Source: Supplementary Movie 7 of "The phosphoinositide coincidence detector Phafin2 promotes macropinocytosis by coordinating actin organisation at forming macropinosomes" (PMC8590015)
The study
The authors film cultured human cells taking up fluid in large vesicles (macropinosomes), and test which membrane lipids, including PtdIns3P, matter for where the lipid-binding protein Phafin2 is found.

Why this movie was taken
It is the control for acute release of MTM1, a phosphatase that removes PtdIns3P. Here MTM1 carries the C375S mutation and is catalytically inactive. An RPE1 cell (human retinal pigment epithelium) stably expresses Phafin2-GFP (green) and mCherry-FKBP-MTM1(C375S) (red). Overnight rCD1 tethers the red protein to a mitochondrial anchor; FK506 (1 µM), added during filming, is meant to free it into the cytoplasm. The anchor's blue tag is not displayed. The colours are assigned from the methods, as the frames carry no labels. Single merged panel, deconvolved, one image every 5 s. HGF was generally added before imaging to stimulate macropinocytosis. The moment of FK506 addition is not marked, and no clock or scale bar is visible.

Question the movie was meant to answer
Where are Phafin2 and the inactive MTM1 before and after FK506, and does either distribution change over time?

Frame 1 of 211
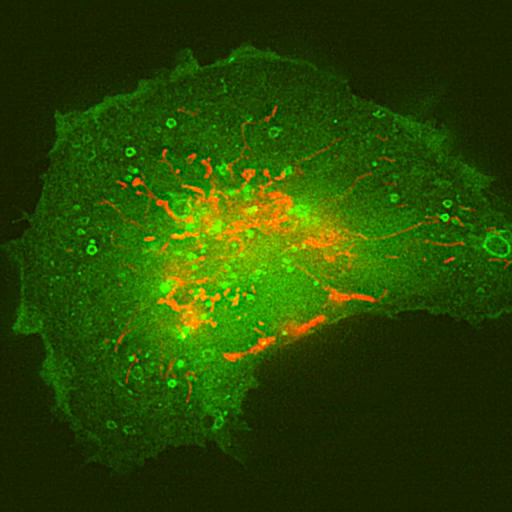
This RPE1 cell is taking up fluid by macropinocytosis: in cells of this kind, actin-driven ruffles fold over at the margin, seal into large vesicles, and mature as they move inward. Class III PI3-kinase (VPS34) normally makes PtdIns3P on maturing vesicles and endosomes, and Phafin2 can bind that lipid through its FYVE domain; its PH domain also contributes to membrane binding.

Phafin2 is already on membranes here. It outlines many vesicles as closed rings, including one very large vesicle in the cell's extension that is probably a macropinosome, and it marks smaller compartments crowded near the cell centre. A diffuse pool fills the cytoplasm, and the ruffled margin carries a faint signal that may partly reflect folded, thicker cell edge.

The inactive MTM1 is held on mitochondria, tracing thin tubules toward the periphery and thicker, clustered ones centrally, so the rCD1 tether appears to be working and FK506 has had no evident effect yet. FK506 should compete for FKBP and let MTM1 disperse. Because C375S cannot dephosphorylate PtdIns3P, Phafin2 should stay on its vesicles if lipid removal, rather than the drug or MTM1's mere presence, is what displaces it. One still image cannot show vesicle turnover.

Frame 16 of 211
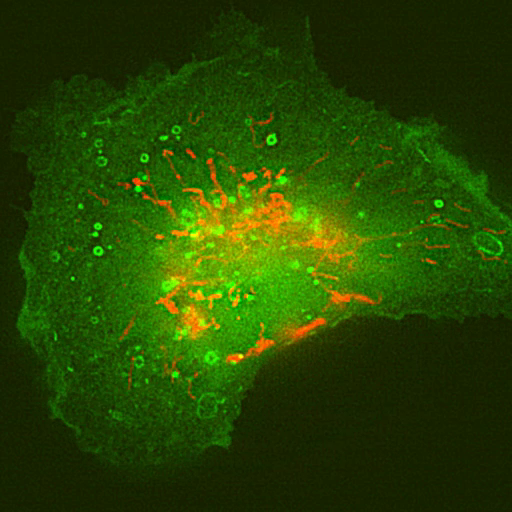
The cell is ruffling actively while its vesicles keep, and in places gain, Phafin2. Over about 75 s, thin lamellipodial sheets advance beyond the old upper margin. The Phafin2 signal along that margin is left behind as streaks inside the new edge, which fits folded ruffle membrane, though local Phafin2 recruitment is also possible.

One vesicle outside the mitochondrial cluster turns from a faint ring into a smaller, much brighter one, and faint rings nearer the left edge also sharpen as they shift inward. Probably VPS34 is adding PtdIns3P as these vesicles mature, while shrinkage concentrates Phafin2 on less membrane; a focus change could contribute. The very large vesicle in the extension flattens slightly but keeps its coat.

Inactive MTM1 stays on mitochondria, which bend and shift without losing signal. No FK506 release is evident, so this looks like baseline vesicle behaviour.

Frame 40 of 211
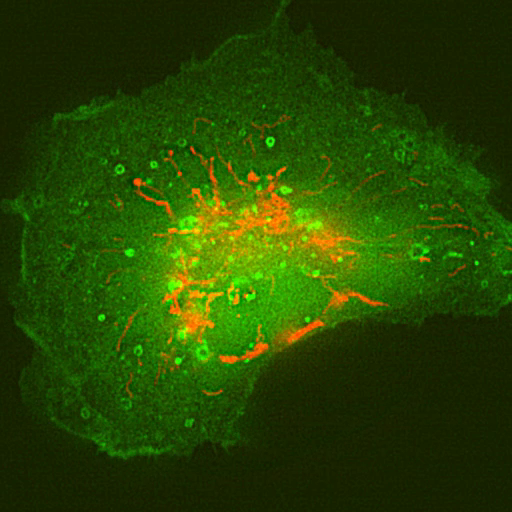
The cell is forming new macropinosomes while older ones shrink, divide or collapse, all within about 120 s. Just inside the ruffling margins, Phafin2 outlines large, crumpled compartments whose coats last up to about 100 s. The upper-left one smooths into an oval, then collapses within about 20 s into a short bright streak and disappears. Another at the left edge comes and goes, and a lobed one near the upper-right margin divides into a cluster of small, fainter rings. Their shape and place suggest newly sealed macropinosomes squeezed by cortical actin. In the same cell type, Phafin2 is recruited first just after scission and again at the endosomal stage, where it needs PtdIns3P (PMC8325962), so these early coats may not depend on PtdIns3P.

The very large vesicle in the extension holds its coat while moving inward. It then draws out a thread at its trailing end and collapses within about 25 s into a small irregular ring, leaving short bright pieces behind. Tubulation or fragmentation with fluid loss is likely. On the left, rings drift centrally and become compact spots.

Inactive MTM1 remains on mitochondria, so this turnover occurs without evident release.

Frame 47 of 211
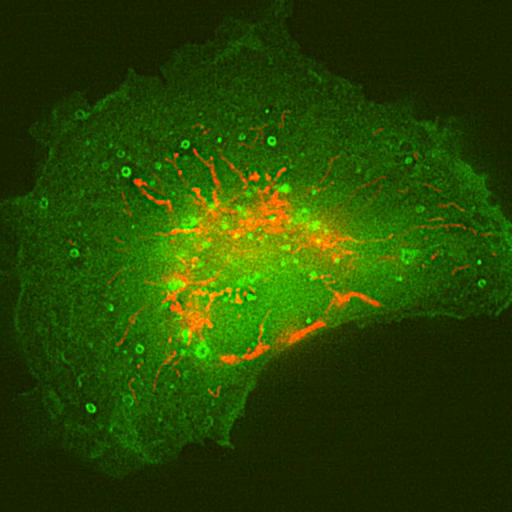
Several peripheral macropinosomes are acquiring a stronger Phafin2 coat within about 35 s, probably as VPS34 supplies PtdIns3P and the longer-lasting Phafin2 phase begins. Faint rings near the lower-left margin, at the far left edge and above the mitochondrial cluster become bright, closed rings while staying vesicle-sized, so shrinkage alone does not explain the gain; small focus shifts still could contribute. A ring also appears just inside the upper-left ruffle.

Other vesicles lose theirs. The cluster near the upper-right margin disperses, leaving mainly one small ring, through fusion, uncoating or departure from focus. A compact spot left of the mitochondria fades. The collapsed vesicle in the extension moves inward, still irregular and now dimmer, and the bright pieces beside it disappear.

Thin sheets advance again along the upper and lower-left margins, so ruffling continues. Inactive MTM1 still traces mitochondria crisply, with no sign of FK506 release, so these gains and losses remain baseline turnover.

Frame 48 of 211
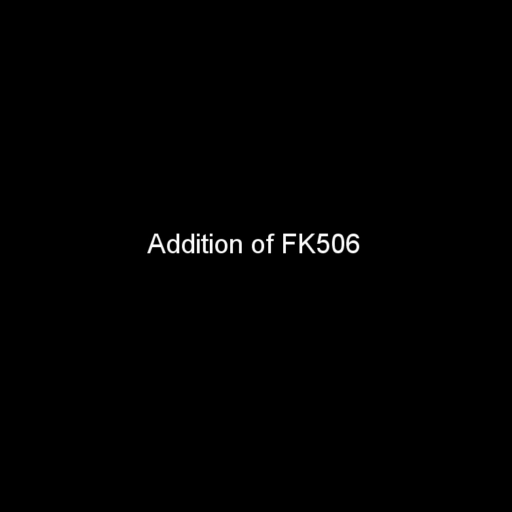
FK506 is added at this point, as a caption card states, so the cell is hidden and its immediate response cannot be read. The card settles the earlier uncertainty: all the vesicle turnover and ruffling so far came before the drug, and the last view of the cell, with inactive MTM1 crisply on mitochondria and Phafin2 on many rings, is the baseline for comparison.

FK506 should now cross the plasma membrane and compete with rCD1 for FKBP, so MTM1 would leave the mitochondria for the cytoplasm as tethers dissociate. Freed C375S protein could still bind phosphoinositides without hydrolysing them, so it also tests whether mere occupancy displaces Phafin2. FK506 with endogenous FKBP12 also inhibits calcineurin, an effect this control shares with active MTM1. The card may hide a pause of unknown length, and drug addition can shift focus, so individual vesicles should be matched across it cautiously.

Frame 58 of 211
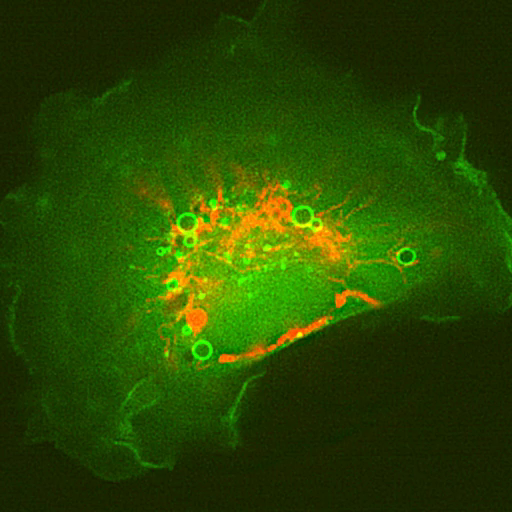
Phafin2 remains firmly on macropinosomes in the first image after FK506; the card gives no measure of the time that has passed. Smooth, bright rings sit beside the mitochondrial cluster, near the probable nucleus and in the extension, so PtdIns3P probably persists on them. Two large rings touch smaller ones, which could be docking, fusion or fission; one still view cannot tell. The margins keep upright, folded ruffles, so the drug has not stopped ruffling. The focal plane is higher in the cell than before the card: the thin periphery and its mitochondria are blurred, so the scarcity of coated vesicles there does not show that they have moved inward or lost Phafin2.

Inactive MTM1 still traces mitochondrial tubules and thick bundles, and a round MTM1-positive body beside the nucleus is now sharp. The diffuse MTM1 signal is no higher than before the drug, so little has been released. The small touching rings carry both signals, which could mean MTM1 binding there, or simply mitochondria lying over them. Phafin2's persistence therefore does not yet test the effect of released C375S protein.

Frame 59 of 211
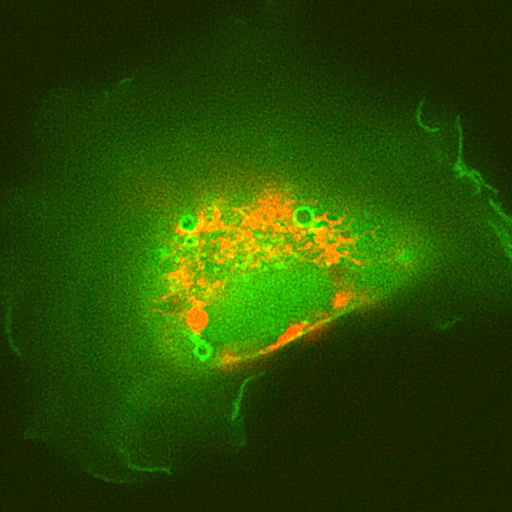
The cell probably changed little in these 5 s. The focal plane moves further upward, so the peripheral fading should not be read as FK506 releasing MTM1 or as Phafin2 leaving membranes. Mitochondrial tubules in the thin periphery and the vesicle in the extension blur together, while the thicker perinuclear region and the upright folds of the marginal ruffles stay sharp. The cell outline hardly moves, which argues against contraction.

Inactive MTM1 still clearly labels the central mitochondria and the round body beside the probable nucleus, which could be a swollen mitochondrion or a clump of labelled material. The diffuse MTM1 signal in the periphery has not risen, so most of it remains tethered. Phafin2 still coats the large macropinosomes flanking the mitochondrial cluster and the one below the round body. Two of these rings look smaller and thicker, as expected if they are now cut nearer their tops, though some real shrinkage is possible. Their persistent coats suggest PtdIns3P remains available, but with so little evident release, the effect of free C375S protein is still untested.

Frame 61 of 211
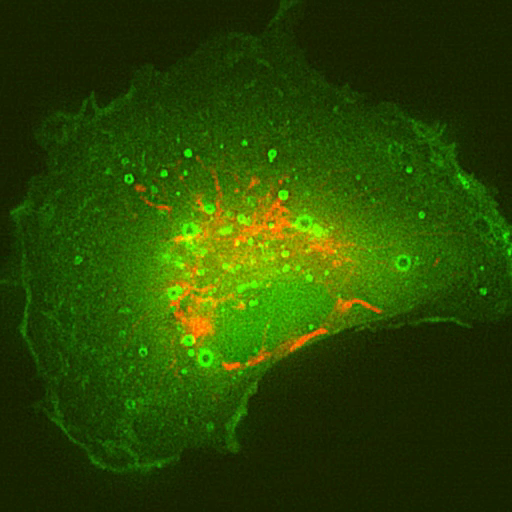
Phafin2 still coats macropinosomes throughout the cell 15 s after imaging resumed. The focal plane has dropped back toward the cell's base between two consecutive images, bringing the thin periphery into view again. Dozens of Phafin2 rings and spots, the whole ruffled margin and the ring in the extension sharpen together within 5 s, too fast and too widespread for new vesicle formation or recruitment. This shows that the peripheral coats had been out of focus rather than lost, so PtdIns3P probably remains on these vesicles.

Inactive MTM1 still marks thin peripheral tubules and the mitochondria along the concave edge. The central network looks sparser in a diffuse haze, and the round body beside the nucleus blurs, partly because they lie above this plane. The peripheral cytoplasm carries only about a fifth more MTM1 signal than before the drug, so release may be starting but most of the protein is still tethered. The ruffled margins remain in place.

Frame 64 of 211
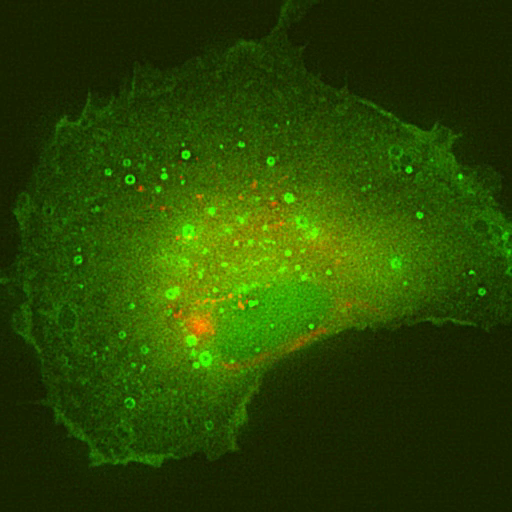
FK506 is now taking inactive MTM1 off the mitochondria. Within 15 s its signal fades stepwise on the central network, the peripheral tubules and the mitochondria along the concave edge, where about three quarters of the contrast is lost. Over the same 15 s, diffuse MTM1 in the peripheral cytoplasm rises to nearly twice its level before the drug. Loss from one place with gain in another is what tether release predicts and defocus does not, and Phafin2 rings beside the fading tubules stay sharp. A small further drop in focus may contribute near the centre, where several rings, including the one in the extension, fill in. The round body beside the nucleus keeps most of its signal, so release is incomplete.

Phafin2 stays on macropinosomes throughout, the first sign that freed C375S protein does not displace it, as expected if PtdIns3P is untouched. MTM1 does not visibly gather on these rings. Large, faint Phafin2 outlines just inside the left margin suggest that new macropinosomes are still forming.

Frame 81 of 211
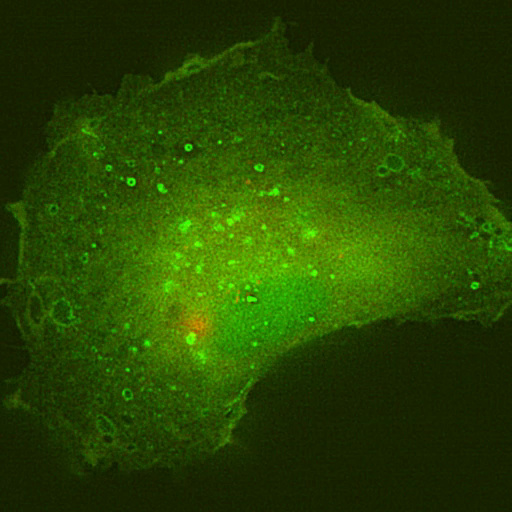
Inactive MTM1 has left almost all the mitochondria. Diffuse MTM1 in the periphery approaches its plateau, about 2.4 times the level before the drug, within some 15-20 s, and the last tubule fragments and the strand along the concave edge fade over the next half-minute. The round body beside the nucleus dims more slowly and keeps about half its signal. The cytoplasm and ruffled margins now carry MTM1, while the nucleus does not gain, probably because the fusion, roughly 110 kDa, is too large to diffuse in readily.

Phafin2 stays on membranes. Two rings in the upper-left cytoplasm persist, and the large compartment inside the left margin gains a clearer, uneven coat. Near the upper-right margin, a dark-lumened vesicle beside a coated ring gains its own Phafin2 coat and, within 5 s, the two fuse into one larger compartment. In the extension, a dark-lumened vesicle gives way to branched Phafin2-positive threads that last about 40 s, probably a collapse or tubulation. Some central rings blur, which defocus could explain. Free C375S protein therefore causes no general Phafin2 loss and does not block membrane fusion, which fits intact PtdIns3P.

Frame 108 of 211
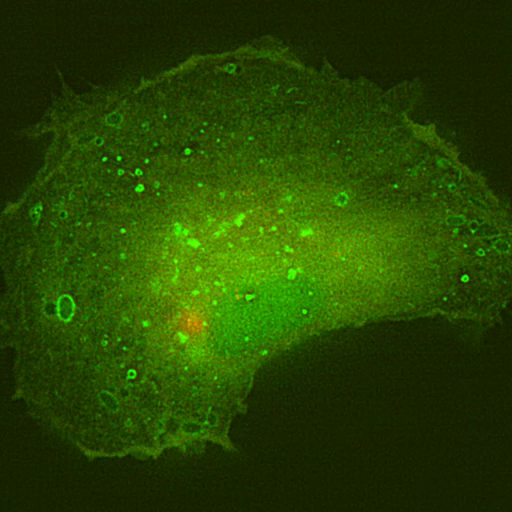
Macropinosomes still fuse, mature and gain Phafin2 with inactive MTM1 free in the cytoplasm. Of the two large compartments inside the left margin, the inner starts as a crumpled outline with short projections, rounds up within about 45 s, and acquires a bright, even coat by about 70 s. It hardly shrinks, so the gain probably reflects recruitment as VPS34 makes PtdIns3P, the longer Phafin2 phase. Its outer neighbour becomes coated too, then loses most of that signal in the last 15-25 s, leaving a smaller, dark lumen. The inner ring stays sharp, so defocus is unlikely; uncoating between Phafin2 phases is possible, and no MTM1 visibly gathers there.

Near the upper-right margin, a large ring fuses with the small ring attached to it within one 5 s interval. The product then travels inward and shrinks to a small ring over about 80 s, carrying a short Phafin2-positive bud on its trailing side, so membrane is probably leaving as well as fluid. A lower-left ring contracts and brightens. Crumpled outlines inside the lower margin and new rings near the upper margin suggest continuing uptake. MTM1 remains diffuse, with residual signal beside the nucleus. Because Phafin2 is newly gained after release, not merely retained, this supports intact PtdIns3P more strongly than before.

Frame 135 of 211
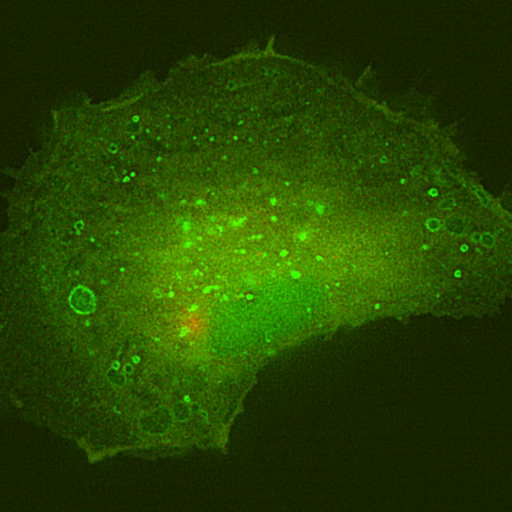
Two neighbouring macropinosomes inside the left margin fuse, with inactive MTM1 free around them. The outer one, which had lost most of its Phafin2, regains a coat within about 25 s and lies flattened against its partner. About 20 s later the wall between them vanishes within a single 5 s interval, leaving one larger compartment. Over the next 15 s its coat thins and its inner side becomes notched, beside a small adjoining vesicle; it then rounds up and brightens. The recoating strengthens the earlier suggestion of a gap between two Phafin2 phases, the second probably reflecting PtdIns3P made by VPS34. In other endosomes, PtdIns3P helps recruit tethers such as EEA1, so fusion fits an intact lipid supply without proving it.

Inside the lower margin, a small coated ring and its neighbours give way within about 10 s to one large crumpled outline, possibly another fusion. These compartments then become dark lumens with weak coats, and faint rounder rings appear there later. This could be the same two-phase sequence, though individual vesicles are hard to match. In the extension, several rings become clearer. MTM1 stays diffuse, is excluded from the vesicle lumens and keeps the same remnant beside the nucleus, and ruffling continues, so the released mutant blocks neither recruitment nor maturation.

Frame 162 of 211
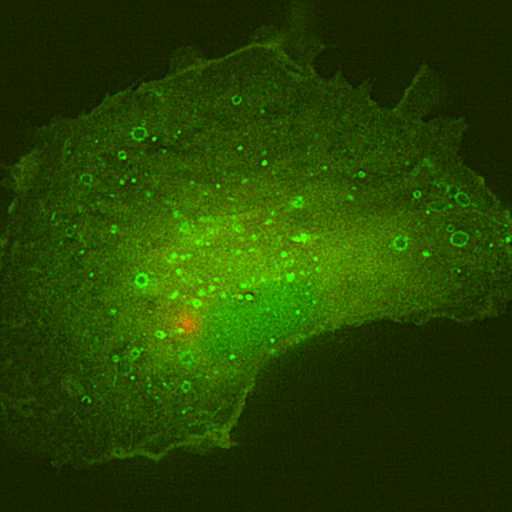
The fused macropinosome on the left shrinks to about half its diameter as it travels toward the cell centre, mostly within about 70-80 s, and then nearly holds its size. Early on it draws out and sheds several Phafin2-positive pieces from its trailing side within about 15 s, so it is probably losing membrane by tubulation or fission as well as fluid; its thicker, brighter coat may partly be Phafin2 concentrated on less membrane. In macrophages, such shrinkage needs ion efflux through channels activated by PtdIns(3,5)P2, which PIKfyve makes from PtdIns3P (PMC9630563), so it fits an intact lipid supply.

The cell also keeps fusing macropinosomes. In the extension, a brightly coated ring merges with a larger, dim neighbour within 5 s, just after that neighbour's coat sharpens; the product moves inward, shrinks and regains a thicker coat. A second pair beside it merges about 5 s later. The large lower compartment gains coat, probably merges with the ring touching it, elongates inward, and within about 10-15 s collapses into short threads and fragments. The small bright ring left there was already its neighbour.

Inactive MTM1 stays diffuse without visible enrichment on these vesicles, and its remnant persists. With new ruffles rising along the upper margin, the released mutant has not visibly stopped either uptake or later maturation.

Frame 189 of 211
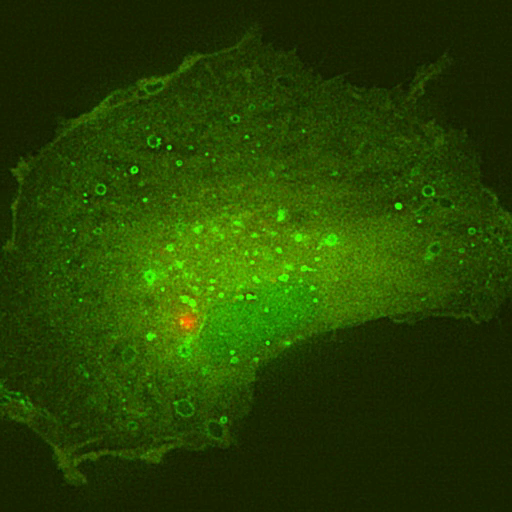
Phafin2-coated macropinosomes continue to mature, each at its own pace, with inactive MTM1 still free in the cytoplasm. The ring at the base of the extension travels inward for about 65-90 s, then slows beside the perinuclear compartments, smaller and more thickly coated. About 70 s in, it briefly extends a thin Phafin2-positive thread ahead of it toward the cell centre, probably a membrane tubule pulled by a microtubule motor; in this cell type Phafin2 recruits the motor adaptor JIP4 to tubulating parts of macropinosomes (PMC8325962). A smaller ring nearby condenses into a bright compact spot within about 65 s, as expected if fluid and membrane leave while Phafin2 stays. In the extension, one compartment loses its coat, regains it for some 20 s and loses it again, leaving a dark lumen, while another flattens and varies in brightness. The ring beside them keeps its coat, so this loss is local and probably reflects vesicle stage more than focus.

Uptake also continues. Ruffles fold back at the upper-left and lower-left margins, where Phafin2 outlines new irregular compartments within the folds, and larger faint rings appear inside the lower margin. MTM1 shows no clear enrichment on these membranes and its perinuclear remnant persists, so the mutant's presence alone does not displace Phafin2.

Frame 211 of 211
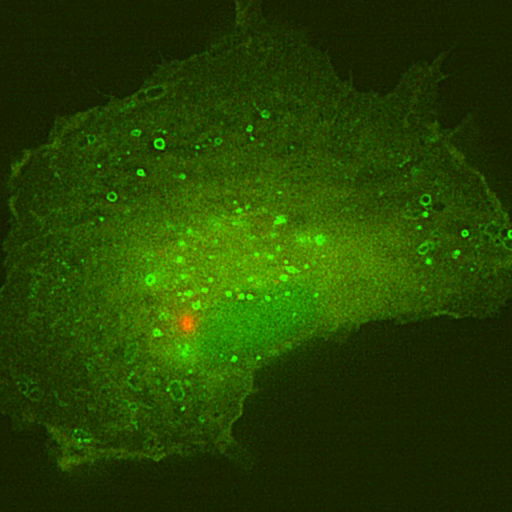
To the end of filming, about 12 min 45 s of images after FK506, the cell keeps making and maturing Phafin2-coated macropinosomes, with inactive MTM1 free throughout the cytoplasm. At the lower-left margin, the compartments in the folded ruffle separate within about 35 s into small rings and a curved, flattened profile. Their coats then fade over the next minute or so, most clearly on the curved one, which fits the brief early Phafin2 phase. A new coated cluster appears in the ruffle nearby at the end.

Older vesicles do the opposite. Three rings in the upper-left cytoplasm persist and move slightly inward, and the largest ends with a thicker, brighter coat. In the extension, neighbouring compartments behave differently: one already coated ring brightens, the dark lumen beside it stays uncoated, and a larger, dimming one shrinks to a small curved outline beside a bright spot, probably by losing membrane and fluid.

MTM1 shows no visible enrichment on these rings, and its perinuclear remnant persists, compact and at least as bright as before. Releasing the inactive protein therefore does not displace Phafin2 here. Loss with active MTM1 would point to PtdIns3P removal, although this movie measures neither the lipid nor phosphatase activity.

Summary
The cell takes up fluid in actin-driven ruffles. Macropinosomes then mature inward, where VPS34-made PtdIns3P is known to recruit Phafin2. For the first 4 min, inactive MTM1 stays tethered to mitochondria while Phafin2 coats vesicles that form, shrink, divide or collapse. A caption card marks FK506 addition at about 3 min 55 s by frame count; its ten still frames give no measure of the real gap. MTM1 is still on mitochondria for the first 15 s of renewed imaging, then leaves most of them within about 30 s (5 min to 5 min 30 s by frame count), while diffuse MTM1 in the periphery rises about 2.4-fold. Only a perinuclear remnant stays. Free MTM1 stops neither ruffling, fusion nor maturation. Between about 7 and 9 min, a crumpled compartment rounds up and gains an even Phafin2 coat; its neighbour then loses its coat, recoats and fuses with it at about 9 min 45 s. The product shrinks while moving inward and shedding pieces. Phafin2-coated vesicles persist to the end at 17.5 min, so release of a phosphatase that cannot remove PtdIns3P leaves the Phafin2 cycle visibly intact.

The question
The movie answers this clearly for distribution and partly for mechanism. Before FK506 (frames 1-47), MTM1 is on mitochondria; Phafin2 is on macropinosomes, smaller compartments and ruffled margins, with a diffuse pool. After FK506, MTM1 moves into the cytoplasm mostly between frames 61 and 67, leaving one remnant; its signal at Phafin2 coats does not rise above the level before release. Phafin2 keeps the same kinds of location, and coated structures occupy about 5% of the cell interior both before and well after release, although individual vesicles gain and lose Phafin2; frames 108, 135 and 211 show this best. In the paper's companion movie with active MTM1 (Supplementary Movie 6), the same measure falls by about a quarter within a minute of release. High focus in frames 58-60 hides peripheral vesicles and may mask the first seconds of release. One cell per condition, without PtdIns3P or enzyme-activity measurements, cannot by itself show why Phafin2 stays.

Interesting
First, macropinosomes that are dim or uncoated gain a Phafin2 coat just before fusing with a coated neighbour (frames 70-72, 108-118 and 142-144), each wall vanishing within 5 s. Recoating may mark a switch to a PtdIns3P-bearing, fusion-competent state. I am fairly sure of the sequence, but not of the link. Imaging a PtdIns3P probe, Rab5 and EEA1 with Phafin2, with and without a VPS34 inhibitor, would test it.

Second, an MTM1 remnant beside the nucleus outlasts release, losing about half its signal by frame 81 and looking compact and slightly brighter at the end (frames 187-211), perhaps through focus. It could be tethered protein on abnormal mitochondria, or an aggregate. Its persistence is clear, its identity unknown. The undisplayed anchor channel, a mitochondrial dye and photobleaching would distinguish these.

Third, freed MTM1 contributes signal at ruffled margins (frames 70-211). This may reflect thicker, folded edges, or phosphoinositide binding through its PH-GRAM domain. I favour thickness, because MTM1 and Phafin2 are raised there by a similar factor, about 1.6-1.8, over the nearby cytoplasm; but Phafin2 also binds membranes, so it is not an inert reference. Ratio imaging against an inert cytosolic protein, plus a PH-GRAM mutant, would test this.

